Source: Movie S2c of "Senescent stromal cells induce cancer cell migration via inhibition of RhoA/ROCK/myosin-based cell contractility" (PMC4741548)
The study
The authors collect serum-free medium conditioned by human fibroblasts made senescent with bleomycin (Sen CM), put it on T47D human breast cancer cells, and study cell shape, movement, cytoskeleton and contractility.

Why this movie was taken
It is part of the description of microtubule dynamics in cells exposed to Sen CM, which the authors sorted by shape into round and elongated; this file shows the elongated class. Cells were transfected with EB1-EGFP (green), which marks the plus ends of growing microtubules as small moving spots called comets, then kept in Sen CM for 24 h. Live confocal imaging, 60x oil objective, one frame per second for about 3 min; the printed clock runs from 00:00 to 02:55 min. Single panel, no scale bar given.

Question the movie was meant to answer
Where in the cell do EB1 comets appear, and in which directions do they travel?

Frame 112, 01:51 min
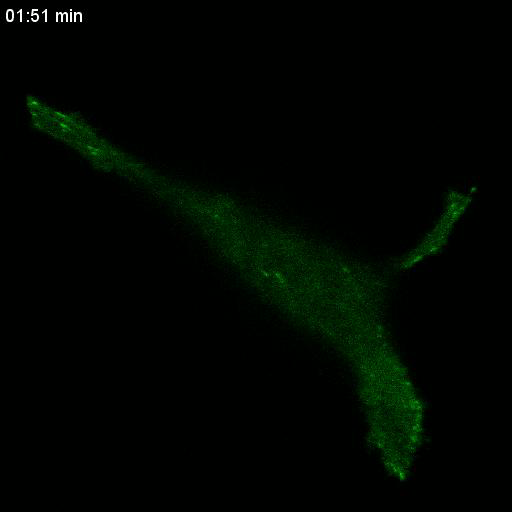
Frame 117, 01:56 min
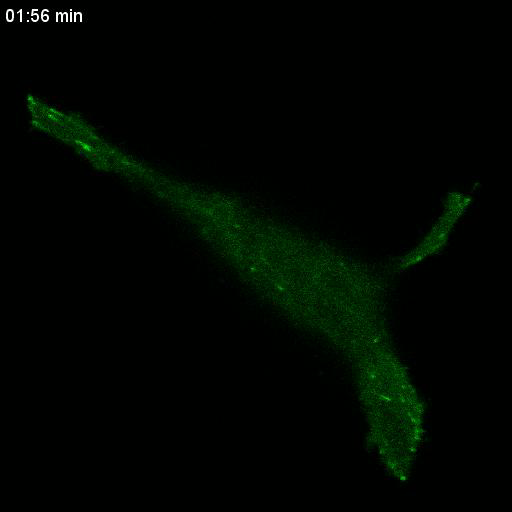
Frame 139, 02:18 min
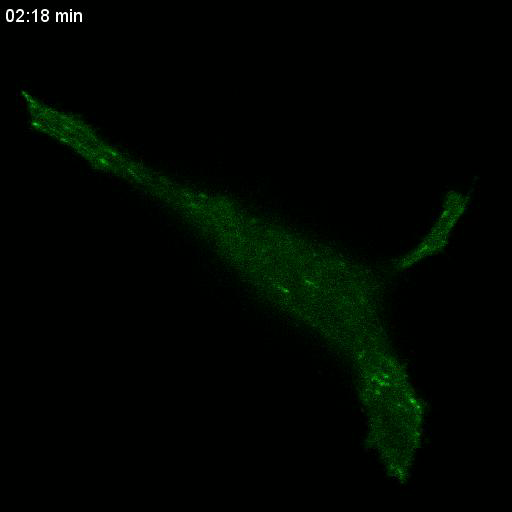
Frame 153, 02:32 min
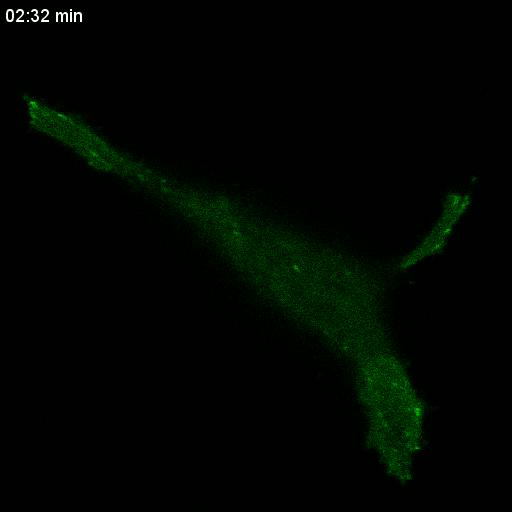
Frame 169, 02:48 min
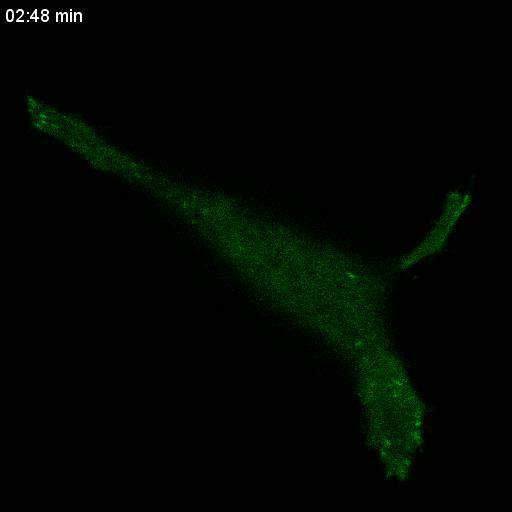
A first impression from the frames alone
A starburst of short plus ends appears after two opposed microtubules meet. Seen: comets from the two flanks converge around frame 133, and by frames 136-139 several short comets with different orientations occupy a small area, then spread out by frames 141-146. More ends are visible than the two clearly followed in. Inference: besides simple crossing or a bundle entering focus, microtubules may have been severed at their crossings, with new plus ends rescued, or nucleated locally from a Golgi fragment or by branching. Severing at crossovers is known to amplify microtubules in plant cortical arrays; whether it happens in this cell is a guess. The burst is the densest multidirectional event in the movie.

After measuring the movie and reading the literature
Comet cluster at a crossing, origin unresolved
Where two growing microtubules crossed in one branch of one cancer cell, three or four extra growing tips became visible within seconds, but tips without a visible origin are the rule in this movie and the cluster is no stronger than chance would give somewhere in it, so cutting or new birth of microtubules at the crossing is not shown.

In the broad lower process of this elongated T47D cell, two growing microtubule ends meet around frame 133. A comes from the left flank, B from above. They cross at roughly a right angle rather than head on. Within about six seconds further EB1 comets are visible around the meeting point. Two clear comets and one faint one go in, up to six come out, and three or four have no visible ancestor. Frames are neither duplicated nor displaced. The first reader saw something real, once, in one cell.

Starburst is the wrong word. Three comets head at 38-39 degrees and three at 84-116, so the pattern is a grid of two families. It is not the densest event: comet signal ranks ninth among ten listed, although its rise is second. For that spot alone the births are bunched (7 of 23 in 10 s, p = 0.025), but shuffled movies usually contain a stronger cluster somewhere.

Whether the ends were made at the crossing is untested: there is no tubulin label, z-stack or perturbation. Severing predicts new ends on the crossed filaments at the cut. One comet, E, fits. C starts on B's line yet runs parallel to A, F starts 15 pixels away, and H lies ahead of A. Over 24 crossings in this movie, and 95 and 21 in two sister movies, later births are no more frequent than at the same places at random times, though they exceed births before the crossing. The test is weak for a rare event.

The plain account is that ends become visible as they enter a thin optical section. In its favour, 63% of 145 births in this process have no visible ancestor, so unexplained ends are normal here. Against it, the rest of the process kept its sharpness, C and H follow no earlier track, and reuse of tracks by the others is no higher than in the process at large. Part of the excess may be B turning into C. I give the plain account 65%, local nucleation 15%, identity errors 13% and severing 6%.

The source paper reports comet speed and direction as plots and 10 s overlays; this cell is Fig S3e, which does not show the event. Severing at crossovers is known in plants, spastin repair and rescue are known, and RhoA signalling lowers spastin and katanin in neurons, which makes the idea thinkable, not shown.

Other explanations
(a) Severing at the crossing with rescued ends, about 6%. For: 1 of the 3 or 4 unexplained ends, E, starts at the crossing about 5 s later and runs along B's line; after-over-before asymmetry at crossings. Against: C starts on B's line but runs parallel to A, F starts about 15 px away, H lies ahead of A. No excess over the same places at random times; only 5 of 24 crossings have any later birth, so a rare event would be missed. No tubulin label: untested.

(b) Local nucleation (Golgi fragment or branching on a lattice), about 15%. For: several births within 20 px in 4 s; births recur here at f161-173; C and H have no earlier track to follow. Against: two fixed directions rather than radial; clustering within chance after searching all sites. Branching parallel to the parent is not excluded. Untested.

(c) Deflection or identity ambiguity, about 13%. The tracker links B (375,368) f133 into C (376,368) f134. This explains at most one of the extra ends.

(d) Imaging artefact as full explanation, under 1%. Odd-even brightness alternation of about 10% exists, but cannot make ends that move for 6-13 s.

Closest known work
Nearest to the proposed mechanism: PMC10095967 (opened): in plant cortical arrays katanin at crossovers preferentially severs the overlying, newer microtubule and multiplies ends. Same: new ends at a crossing. Differs: plant, theory and simulation; here 1 end at most fits.
PMC13229199 (opened): spastin nanodamage, GTP-tubulin repair, EB1 binding and rescue, in vitro and with low overexpression in cells. Differs: not a crossing event in the passages read.
PMC7016723 (opened): in DRG neurons and PC12 cells RhoA signalling lowers spastin and p60-katanin, and their knockdown reverses the outgrowth effect of RhoA inhibition. Same: RhoA-low cells with long processes. Differs: expression and outgrowth only.
PMC4074188 (opened): EB1-GFP tracking in U2OS and non-centrosomal, including Golgi, nucleation in interphase cells, so local nucleation would be ordinary.
PMC8211667 (abstract only): katanin at plant nucleation sites. PMC7280784 (abstract only): CLASP and lattice repair.
Left as new: only that one unexplained cluster of 3 or 4 ends, n = 1, at a crossing in an animal cell; no mechanism.

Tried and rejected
Duplicate frames and drift: none. General focus change: none seen, which also counts against a simple focus account. Births within 12 px and 7 frames: event 3, movie maximum 3, shuffled maximum mostly 4-5. Scan with 14 px and 10 frames: junction 4, movie maximum 5, shuffled maximum mostly 5-6. Search-corrected local clustering: not significant. Crossing test in three movies: no excess over same place at random times, but after exceeds before. Track reuse as support for focal entry: rejected, 4 of 6 against 83% in the process. The tracker does recover the tracks of this event; the crossing test nevertheless has low power. Denser cluster at f59-63 near (407,429) viewed: comets converging on the process edge. My first draft said ends 'follow already used tracks'; a check does not support this for C and H, so it is dropped.

